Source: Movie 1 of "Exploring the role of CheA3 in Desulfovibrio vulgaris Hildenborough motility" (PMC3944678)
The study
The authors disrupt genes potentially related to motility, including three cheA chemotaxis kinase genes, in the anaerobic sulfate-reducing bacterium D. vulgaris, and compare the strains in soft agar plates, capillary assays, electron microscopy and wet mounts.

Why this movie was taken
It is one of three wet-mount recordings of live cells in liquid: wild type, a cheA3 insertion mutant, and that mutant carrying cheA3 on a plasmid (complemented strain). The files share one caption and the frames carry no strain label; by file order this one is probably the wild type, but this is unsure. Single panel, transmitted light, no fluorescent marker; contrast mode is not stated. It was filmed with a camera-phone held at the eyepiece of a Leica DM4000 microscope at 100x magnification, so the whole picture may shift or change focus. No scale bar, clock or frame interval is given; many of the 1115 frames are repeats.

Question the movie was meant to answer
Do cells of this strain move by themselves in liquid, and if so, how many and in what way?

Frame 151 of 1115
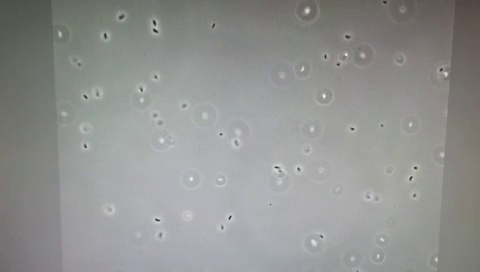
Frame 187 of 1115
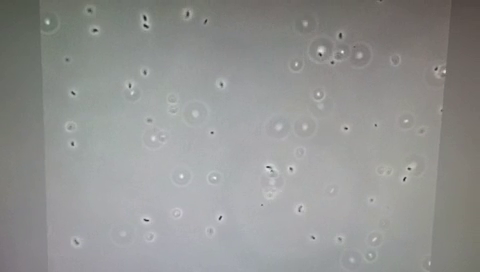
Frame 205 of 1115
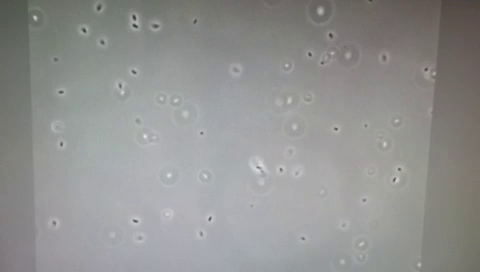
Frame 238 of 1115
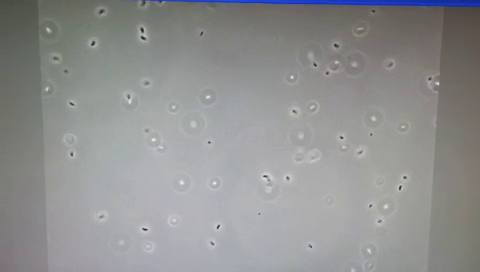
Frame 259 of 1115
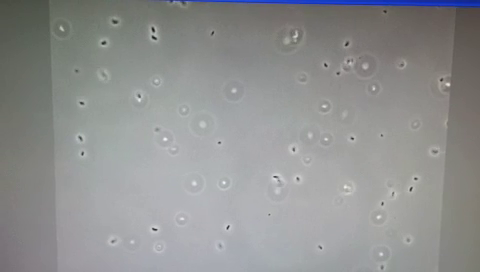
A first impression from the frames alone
Turning sense follows depth: clockwise near the focal layer, counterclockwise in the defocused layer. The frames show smooth arcs and closed loops of opposite sense at different focus, crossing each other among cells that hold their places. The notes count 113 of 120 clearly turning sections as clockwise near focus and 303 of 352 as counterclockwise when defocused. In other bacteria, a body and flagellum counter-rotating beside a wall swim in circles, and facing walls give mirror-image circles. The inference is that most D. vulgaris motors here turn one way and the cells follow two glass faces. The background does not mention this. It could also serve as an optical readout of motor direction without resolving flagella.

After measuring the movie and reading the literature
Bacteria circle opposite ways at two depths
In one liquid-mount film of Desulfovibrio vulgaris, 30 of 30 clearly turning tracks near the focal layer curved clockwise and 53 of 55 out-of-focus ones curved counterclockwise, as expected if nearly all cells turn their propeller the same way between two facing surfaces, although the surfaces themselves were not measured.

What could not be tested comes first. No one refocused on the opposite face, height was not measured, flagella were not resolved and the strains are unlabelled. One of the two other movies, Movie3, does not establish the rule.

The source paper uses these films only to say that all three strains swim. Tracking after alignment on stuck cells shows a strong rule in Movie1. Of tracks that clearly turn, 30 of 30 near-focal ones go clockwise on screen and 53 of 55 defocused ones go counterclockwise; 8 and 20 more turn too little to call. Colour-coded paths show the same by eye, including whole loops. The change is graded with diffraction-ring radius: curvature is +0.032 per pixel at focus, about zero at intermediate rings and -0.036 at the largest. Of 9 tracks that cross focus class with clear turning on both sides, 7 switch as expected and 2 keep one sense. Swimmers crowd at the largest rings with none beyond 14 px, as at a far boundary. Static bright cells do not crowd there, so the boundary is inferred.

Movie2 repeats the rule, 15:3 for sharp tracks and 0:20 for paler ones, with track-level correlation -0.82; a looser threshold dilutes the sharp class to 14:10. In Movie3 counts are 11:3 and 6:9, the correlation is -0.17 (p=0.36), and only 4 of 8 crossings fit, with 2 reversed. An earlier p of 0.02 used a ring cut chosen after the fact.

For Movies 1 and 2 the best account is hydrodynamic circling at two facing solid surfaces by cells mostly in one rotation mode. Beside one wall, opposite rotation gives opposite circles (PMC7834020), so mixed motors would mix senses within a layer; Movie1 shows almost none. It also shows no reversal in 7938 track-frames, where 97 of 114 planted reversals were recovered. Camera movement cannot make opposite arcs at once. The mechanism is inference; a layer-specific rotation mode is less likely but not excluded.

As a readout the turning sense is at most relative: frames show a computer display, so mirroring is unknown, as are viewing side and helix handedness.

The paper reports none of this (Figs 2, 5 and S4 viewed). The nearest opened work is H. pylori at one glass floor, then V. cholerae. What remains new is the depth-sorted example in D. vulgaris: a clean but expected case.

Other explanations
1. Mixed motor directions at one wall. Predicts both senses at one depth and reversals. In Movie1, 0 of 30 dark and 2 of 55 bright clear turners dissent and there are no reversals: about 4% as main cause there. In Movie3 it is a live rival: dark 11:3, bright 6:9, 10 reversal candidates of which at least 2 are tight circles.
2. A different rotation mode in each layer (e.g. oxygen near one face). Would need the motor to switch as cells cross; 7 of 9 crossings switching does not exclude this, but no reversal was seen. About 7%.
3. One glass and one air or slip face. PMC4438609 says E. coli circles CCW at liquid-air and CW at solid; facing each other and seen from one side these should look alike (inference). About 2%.
4. Camera drift, registration or optics. Cannot give opposite senses at once in one registered field. About 1%.
5. Bulk flow. Stuck cells and interleaved arcs of both senses speak against it. Under 1%.

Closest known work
Nearest: PMC7834020 (passages opened), Helicobacter pylori: CW or CCW circling beside a glass floor used to tell pusher from puller mode. Same physics and readout; different species, one face.
PMC8478464 (passages opened), Vibrio cholerae with a single polar flagellum: forward runs along the chamber bottom curve right-handed; 3D tracked. Different species; no two-face comparison in the passages read.
PMC4438609 (passages opened), E. coli simulation: CW at solid, CCW at liquid-air. Contrast is slip, not facing walls.
PMC13078776 (passages opened), E. coli CW and Caulobacter CCW at a solid surface; bottom surface only.
PMC4659942 (listing only, not opened): height from phase-contrast diffraction patterns.
Left as new: the depth-sorted opposite turning in D. vulgaris, and the lack of reversals in one movie. Ten searches found no D. vulgaris report; papers outside the open collection were not searched.

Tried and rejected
Translation-only alignment left zoom and perspective errors in Movies 2 and 3; replaced by affine. Centre intensity alone is a poor height measure in Movie1; ring radius is better. Post-hoc cuts (ring 11 px or more in Movie1, 9 or more in Movie3, -22 in Movie2) were rechecked without or across cuts: Movies 1 and 2 hold, though Movie2's sharp class dilutes to 14:10 at -18; Movie3 loses support. The 51 sharp turns in Movie3 were mostly one spinner. Static bright cells do not cluster at the swimmers' largest ring, so they do not mark a second face; this goes against an easy two-face proof. Two of 9 Movie1 crossings keep one sense. Absolute motor direction was abandoned. The reversal detector missed 17 of 114 planted events in Movie1 and 15 of 43 in Movie3.

